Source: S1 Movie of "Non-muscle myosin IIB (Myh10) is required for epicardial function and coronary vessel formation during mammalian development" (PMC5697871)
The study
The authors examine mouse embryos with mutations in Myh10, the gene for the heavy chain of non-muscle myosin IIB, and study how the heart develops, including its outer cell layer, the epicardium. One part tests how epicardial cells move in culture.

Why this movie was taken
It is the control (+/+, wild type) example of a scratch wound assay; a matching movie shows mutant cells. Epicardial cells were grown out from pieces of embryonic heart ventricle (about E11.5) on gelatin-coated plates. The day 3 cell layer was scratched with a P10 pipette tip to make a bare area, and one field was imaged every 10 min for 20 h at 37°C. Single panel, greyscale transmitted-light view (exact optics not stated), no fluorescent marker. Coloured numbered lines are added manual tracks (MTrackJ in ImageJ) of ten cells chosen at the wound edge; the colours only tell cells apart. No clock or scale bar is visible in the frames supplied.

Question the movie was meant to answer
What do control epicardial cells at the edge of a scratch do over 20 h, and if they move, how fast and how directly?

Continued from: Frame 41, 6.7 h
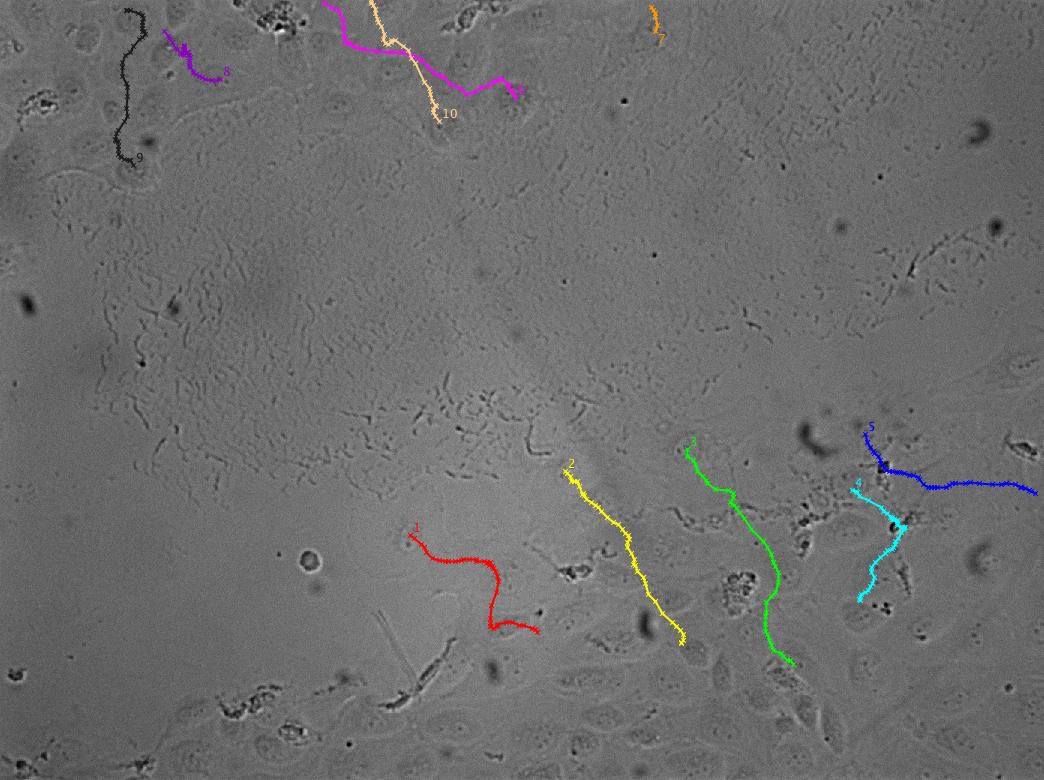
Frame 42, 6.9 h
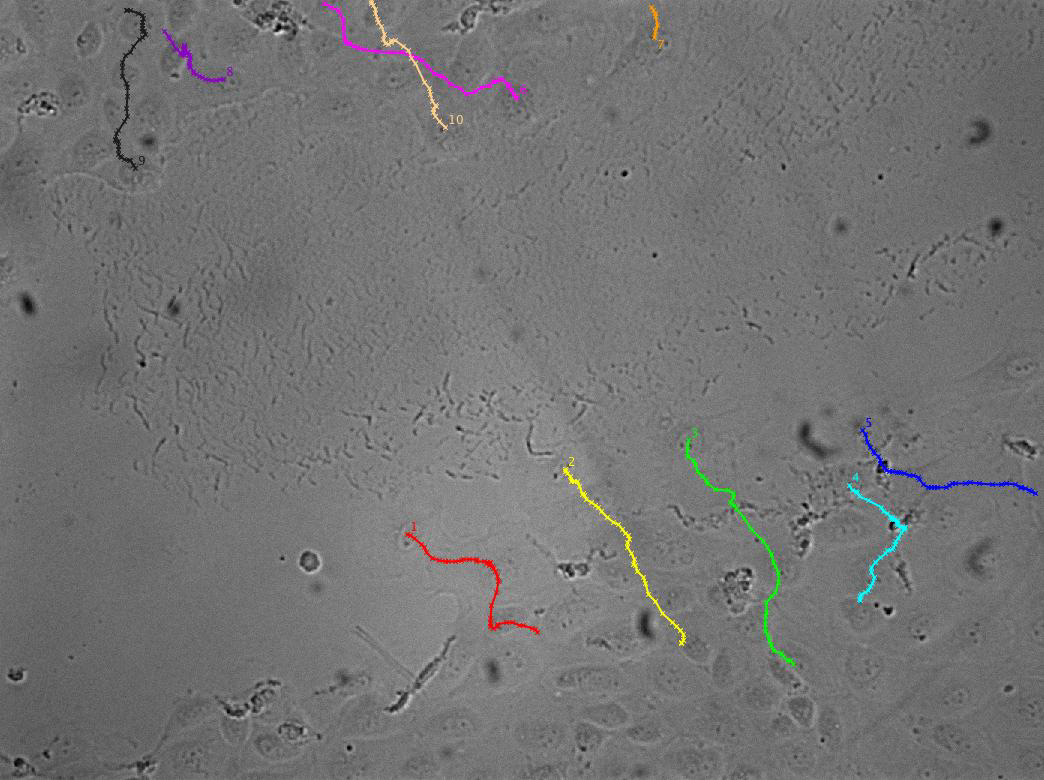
The leaders keep creeping into the gap at uneven rates. Cell 3 takes one of the longest steps, about a quarter of a nuclear length, and now heads straight into the wound. Cell 7, on the far side, and cell 10 make somewhat shorter moves, also inward. Cells 4 and 5 shift slightly, while 1, 2, 8 and 9 hardly move. Short, unsynchronized steps fit cells that each extend and adhere on their own cycle.

Behind cell 3's start, the textured daughter has smoothed into an elongated oval, consistent with continued respreading. Its sister, the oval cell beside it, has instead become rounder and more sharply rimmed. The two daughters of one division are therefore respreading unevenly, perhaps because one still has a tense cortex or less free substrate to grip in the crowded sheet.

The straight double line behind cell 1 has swung again about its end near the debris, as a loose fibre would. The curved margin beside cell 1 is unchanged, so the bay it borders is not yet being filled.

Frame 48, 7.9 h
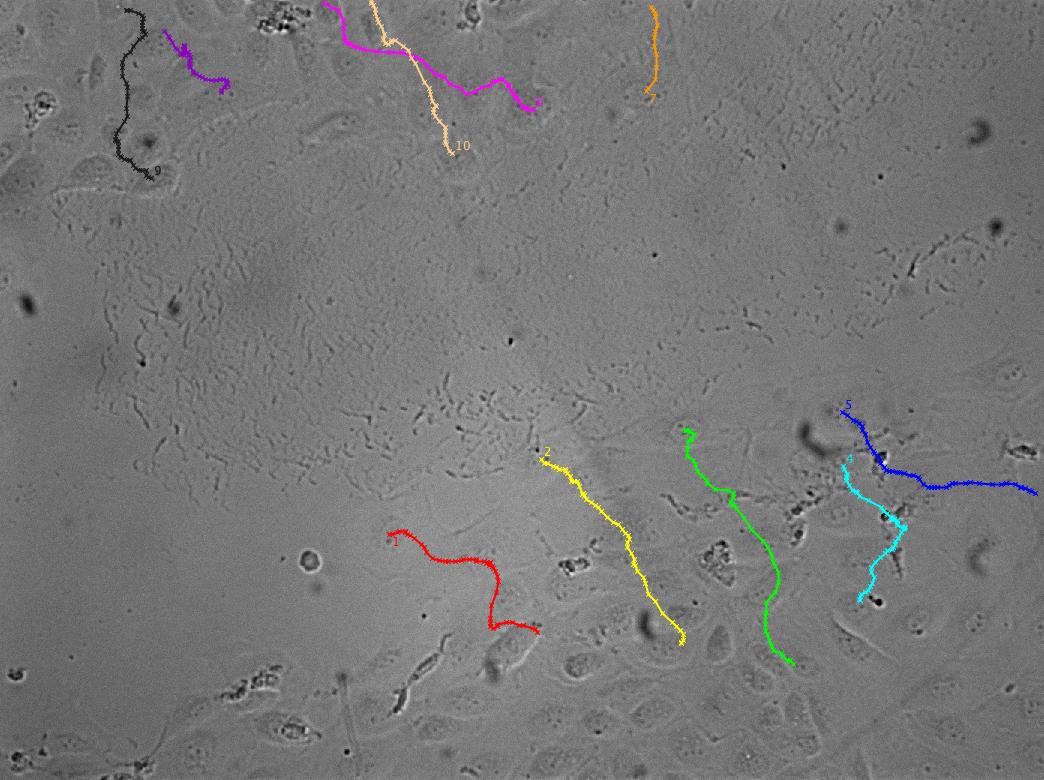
The leaders keep entering the wound, but slowly and unequally: most gain only about half a nuclear length in an hour. Cell 7 is the exception, running nearly straight inward for more than a nuclear length. Cells 2, 4, 5, 6, 9 and 10 creep steadily, cell 1 turns sideways and cell 8 makes little headway. Cell 3 dithers around one spot after its earlier lead, although thin straight margins now fan out between it and cell 2. These may be lamella edges, so protrusion may continue without the body being pulled forward.

Behind the front, the sharply rimmed cell near cell 3's start flattens without dividing, so delayed respreading fits better than a new mitosis. Other followers become narrower and more sharply outlined, including one between the starts of cells 2 and 3 and, by 7.9 h, one at cell 1's start. Contraction, stretching by neighbours or early mitotic rounding are all possible; no daughters are visible.

The double line behind cell 1 has swung far down, confirming a loose fibre.

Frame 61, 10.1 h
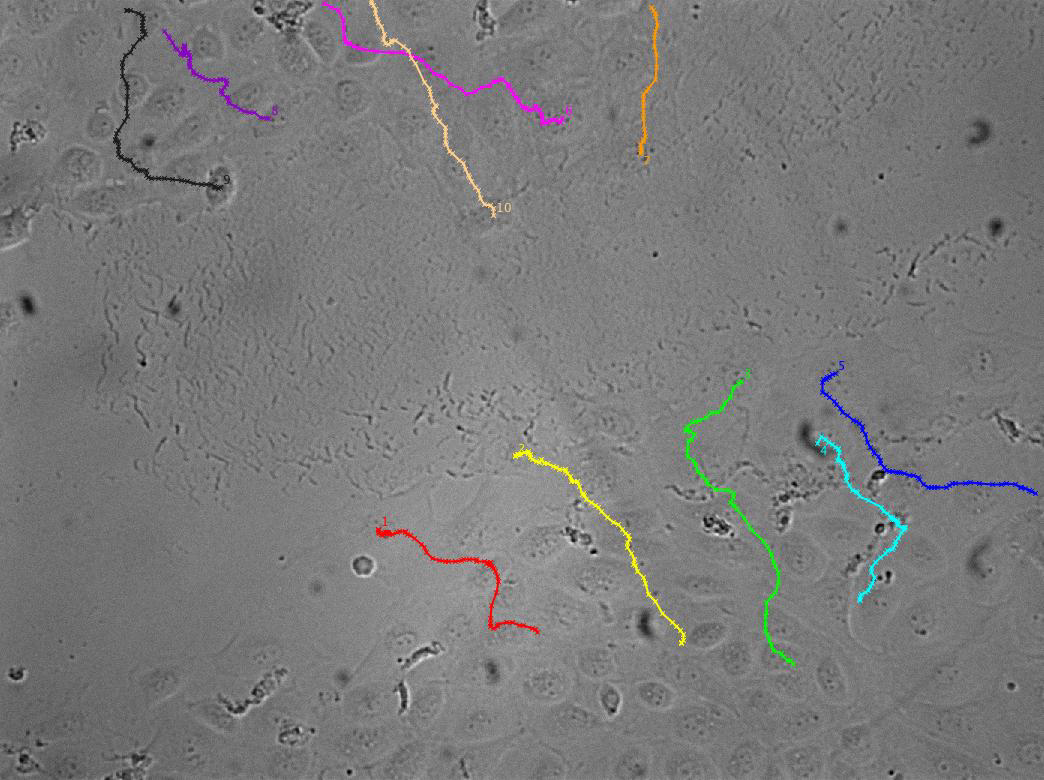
The front keeps closing, now mainly from the far side, while the sheet behind it fills in. Cell 10 runs nearly straight inward for just over two nuclear lengths, cell 7 goes a little less far, and long-stalled cell 8 makes sustained headway. Cell 9 covers similar ground but mostly along its edge; it slows after about 9.1 h and looks compact and textured by 10.1 h. Cell 3 breaks out of its dithering, turns obliquely and gains about two nuclear lengths, probably because a new lamella on that side became dominant. Cells 2, 4, 5 and 6 creep, and cell 1 almost stops.

Followers now crowd behind cells 8 and 9, and one nucleus comes up between cells 2 and 3. This fits coupled advance, though independent crawling could do the same.

Two sharply outlined followers near cell 1's start round up further at 8.1 h, then spread again by about 8.4 h, each with a single nucleus. Such transient contraction without division shows that rounding alone is not proof of mitosis here. A small, sharply rimmed cell deep in the sheet from about 9.4 h may be rounding for division or merely squeezed. At the far edge of the crowd behind cell 9, a cell pulls in to a dense, spiky shape by 10.1 h, possibly entering mitosis.

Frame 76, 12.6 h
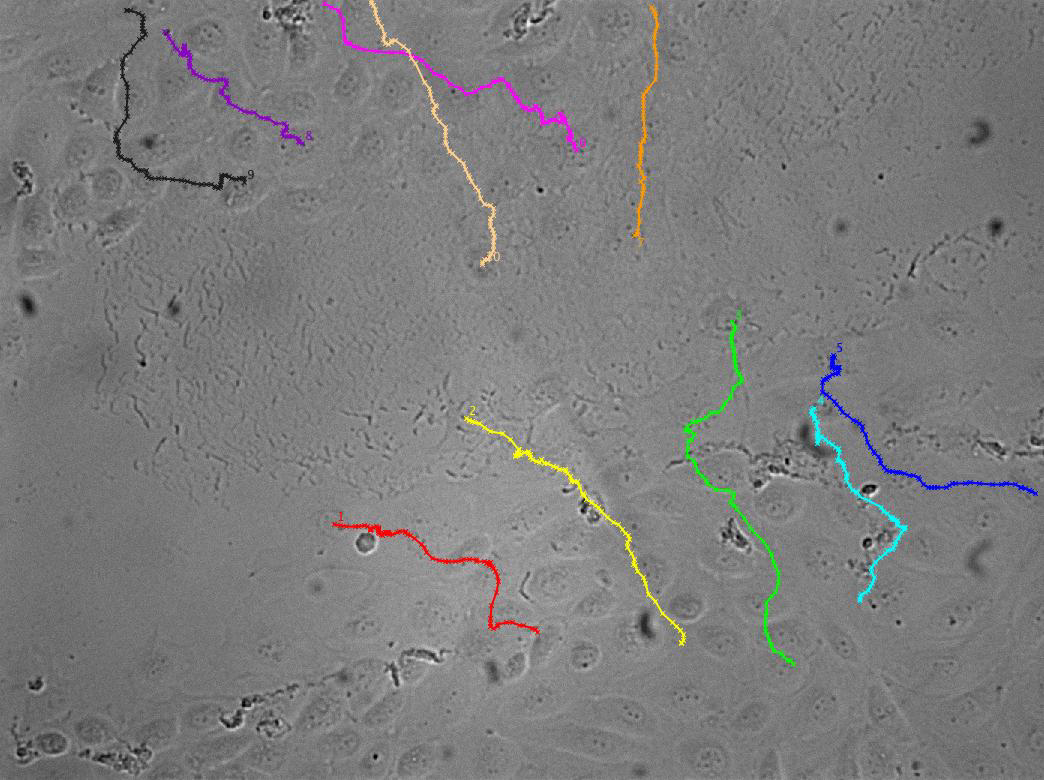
The two fronts are converging along one side of the wound, where cells 3 and 7 roughly halve their separation to about four nuclear lengths; the gap toward cells 1 and 9 stays largely bare. Cell 7 runs straight inward for about two and a half nuclear lengths, while cell 3 turns from its oblique path toward the far side. Cell 10 keeps advancing but bends slightly.

Cells 1 and 2 pause until about 10.9 h, then resume, cell 2 gaining nearly two nuclear lengths and cell 1 running mostly along its edge and speeding up after 12.1 h. Such restarts suggest a new lamella winning out, though none is resolved beforehand. Cells 4, 6 and 8 creep, and cell 5 mostly jitters. Cell 9 loses its compact look and barely progresses without clear daughters, so transient contraction is likelier.

Mitoses cluster behind cell 9. A cell rounds at 10.6 h and is two daughters by 10.8 h, still compact at 11.3 h; a neighbour rounds at 11.6 h and is two round daughters by 11.8 h; and the spiky cell at the edge of view has become compact bodies by about 10.6 h. A further pair appears near cell 1's start by 12.4 h. Division is therefore feeding the crowd that presses behind the slower part of the front. The rimmed cell deep in the sheet fades without evident division.

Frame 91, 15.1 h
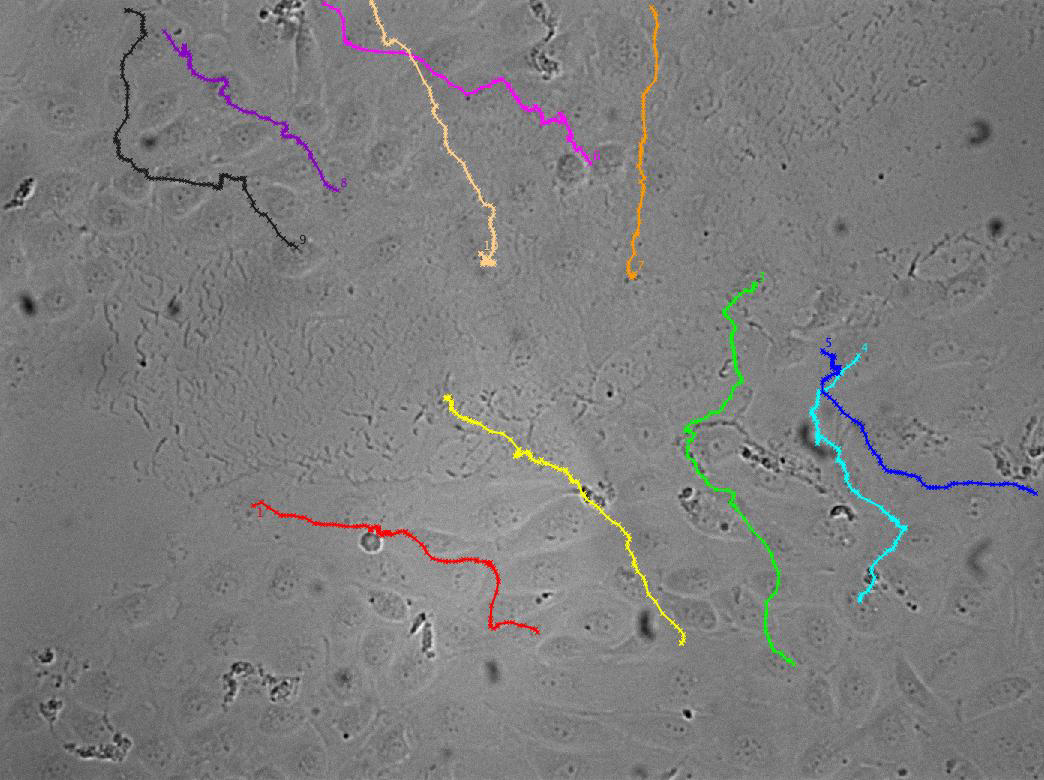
The front is now advancing unevenly: cells 1, 8 and 9 extend into the gap while the leaders facing the opposite side stall. Cell 1 goes over two nuclear lengths, mostly along its edge, and cell 9 turns inward and moves as far. Cell 7 gains about a nuclear length by 13.1 h, then almost stops; cell 10 jitters in place. Cells 3 and 7 therefore come little closer. Flat cells with faint nuclei now lie between the fronts, so contact inhibition of protrusion is a plausible brake, although contacts are unresolved.

Two tracked leaders apparently divide. Cell 5, whose nucleus lies at its track end, contracts to an angular body with a long tail at 13.8 h, is compact and sharply rimmed at 13.9 h, and is two daughters by 14.1 h, spreading again within about 20 min. Cell 6 rounds at 13.9 h and is two dense, round daughters by 14.3 h, flatter but still compact at 15.1 h. Both tracks stop growing shortly before rounding, cell 5's at about 13.1 h and cell 6's at about 13.4 h, so tracking probably ended there. Mitosis thus takes leaders out of migration, though both kept a place near the front. Cell 4 turns obliquely and crosses cell 5's path.

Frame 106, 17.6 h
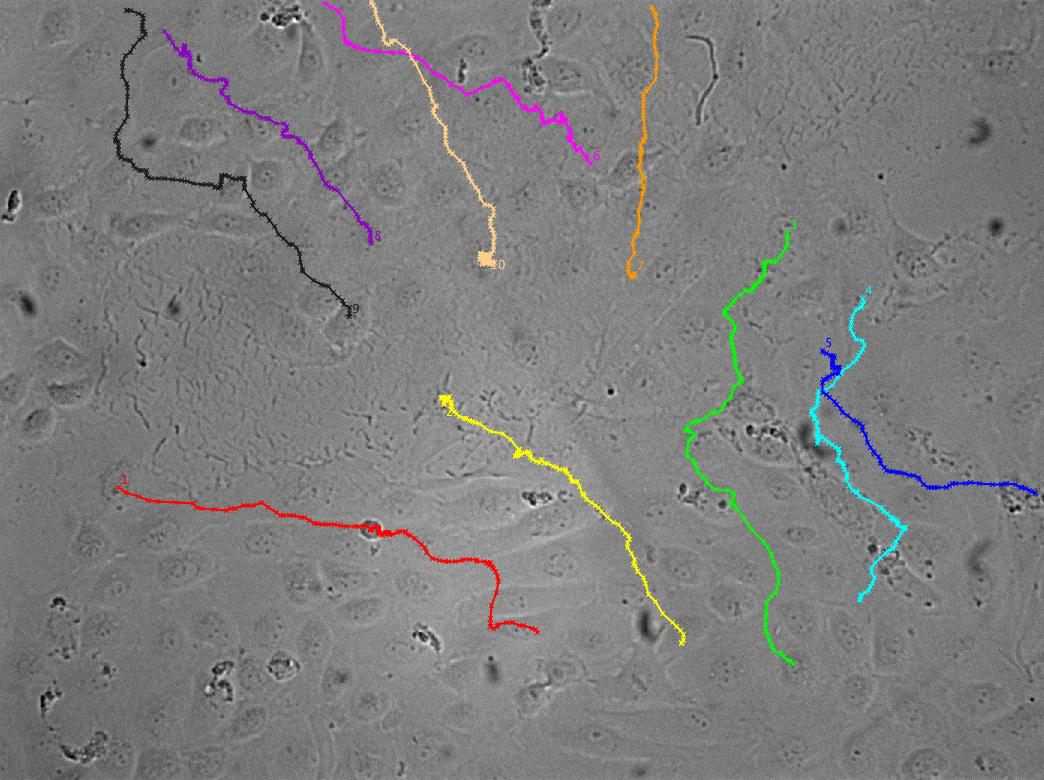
The cells bordering the remaining bare patch keep migrating, while cell 2 and cell 10, where the fronts have come close, mostly do not. Cell 1 runs fastest, about four nuclear lengths on a nearly straight path, but along its edge rather than across the gap, so it is direct without closing much wound. Cell 9 crawls obliquely inward behind a curved margin that moves ahead of it from about 16.0 h, probably a lamella kept extended by Rac-driven actin assembly while myosin II brings the body forward. Cell 8 follows the same way. Cells 3 and 4 move on toward the opposing side; cells 2 and 10 only jitter, which fits contact inhibition.

A flat cell beside the open gap becomes compact and spiky at 17.0 to 17.1 h, and two dense daughters lie there by 17.3 h, another division at the margin.

Tracks 5, 6 and 7 stay frozen. Cells 5 and 6 had divided, and a cluster of nucleoli, probably in cell 7's nucleus, drifts about a nuclear length away from the fixed end of its track, so all three reflect ended tracking rather than arrested cells.

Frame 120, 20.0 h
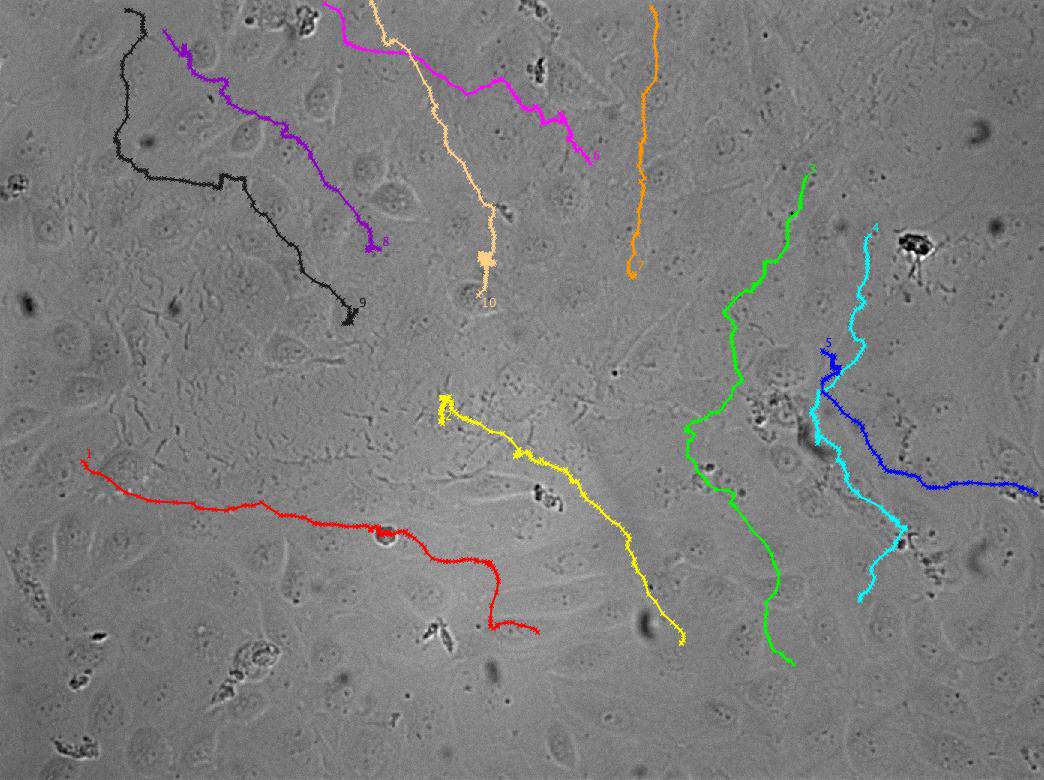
Wound closure is slowing but incomplete at 20 h: the fronts have largely merged on one side, while followers still enter the remaining strand-covered bare patch. Cells 3 and 4 each travel about two nuclear lengths, on beyond where opposing leader 7 was last tracked. Cell 1 finishes its run by about 18.5 h and then stalls; cells 8 and 9 mostly jitter, and cell 2 backs up slightly. Cell 10 escapes its long jitter and moves inward from about 18.3 h, so any contact inhibition there was temporary. An untracked cell below cell 9 extends a long process along the edge of the bare patch.

The dense daughters beside the gap have respread. Two more cells divide almost together: a ragged cell deep in the sheet and a flat cell between the trails of cells 1 and 2 both pull in at 17.8 h, and each is a pair of rounded daughters by 18.0 h.

Beyond cell 4, a flat, granular cell is replaced between 19.5 and 19.7 h by a dark clump with thin strands. Its outline vanishes as the clump appears and the strands mark its former footprint, so apoptotic collapse leaving retraction fibres is likelier than debris landing there.

Overall, control cells move persistently but pause, turn and divide.

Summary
Epicardial cells form a junction-coupled sheet, and removing their neighbours lets edge cells migrate into the free space. In other epithelia, Rac-driven lamellipodia pull on integrin adhesions while myosin II contracts the body and rear. No molecules are visible here, but the behaviour fits that scheme. Edge cells were moving by 2.5 h, mostly into the wound, although one beside the scratch collapsed, probably dying. From 3.5 to 7.9 h each leader followed its own rhythm of advance, pause and turn, while followers filled in behind. Cells divided throughout: pairs of daughters appeared at more than ten places between 3.7 and 18.0 h, with several behind cell 9 between 10 and 12 h. Many began respreading within about 10 min, but some stayed compact for half an hour or more. Leaders 5 and 6 apparently divided by 14.1 and 14.3 h. Between 10.1 and 12.6 h the fronts converged on one side. Cells 2 and 10 then stalled, perhaps through contact inhibition, while cells 1, 8 and 9 kept moving beside the bare patch. By 20.0 h the fronts had largely merged, leaving a thinly populated, strand-covered patch.

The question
Control edge cells leave the margin and migrate persistently but intermittently, so closure is substantial yet incomplete at 20 h. The seven tracks that run to the end give net displacements of about 8–15 nuclear lengths, or roughly 0.4–0.75 per hour; path speeds for all ten are about 0.6–1.0 nuclear length per hour. Paths sampled every half hour are fairly direct, with net displacement about 0.65–0.9 of path length. Direct does not always mean inward: cell 1 runs largely along its edge, cell 7 nearly straight inward, and cell 3 bends repeatedly. The 4.0, 10.1 and 20.0 h frames show this best. The movie answers the behaviour and directness clearly but absolute speed only partly: it lacks a scale bar, tracks 5–7 stop at about 13–14 h, two of them around divisions, and ten chosen cells in one field cannot reveal a myosin IIB effect.

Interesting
1. Cells divide at and behind the front, including apparently two tracked leaders whose tracks end around mitosis. Division may help fill the wound, and rounding could lower measured speed or shorten tracks. I am confident of most of these divisions but not of their contribution to closure. Blocking proliferation, labelling S phase with EdU and excluding dividing cells from tracks would test it; in mutants, cytokinesis timing would be worth scoring.

2. Cells 3 and 4 travel on toward the opposing side while cells 2 and 10 jitter. Contact inhibition may vary, perhaps because some cells are partly mesenchymal. The movements are clear, the cause speculative. Imaging labelled membranes and junctions, then staining for ZO-1 and vimentin, would test it.

3. The last thinly populated area still carries dark strands, while strands elsewhere become hard to see where cells have spread. Residual matrix may slow or guide cells, or cells may remodel it; distance from the fronts could equally explain late closure. My confidence is low. Fibronectin and laminin staining, and wounds on cleaned or freshly coated substrate, would separate these.

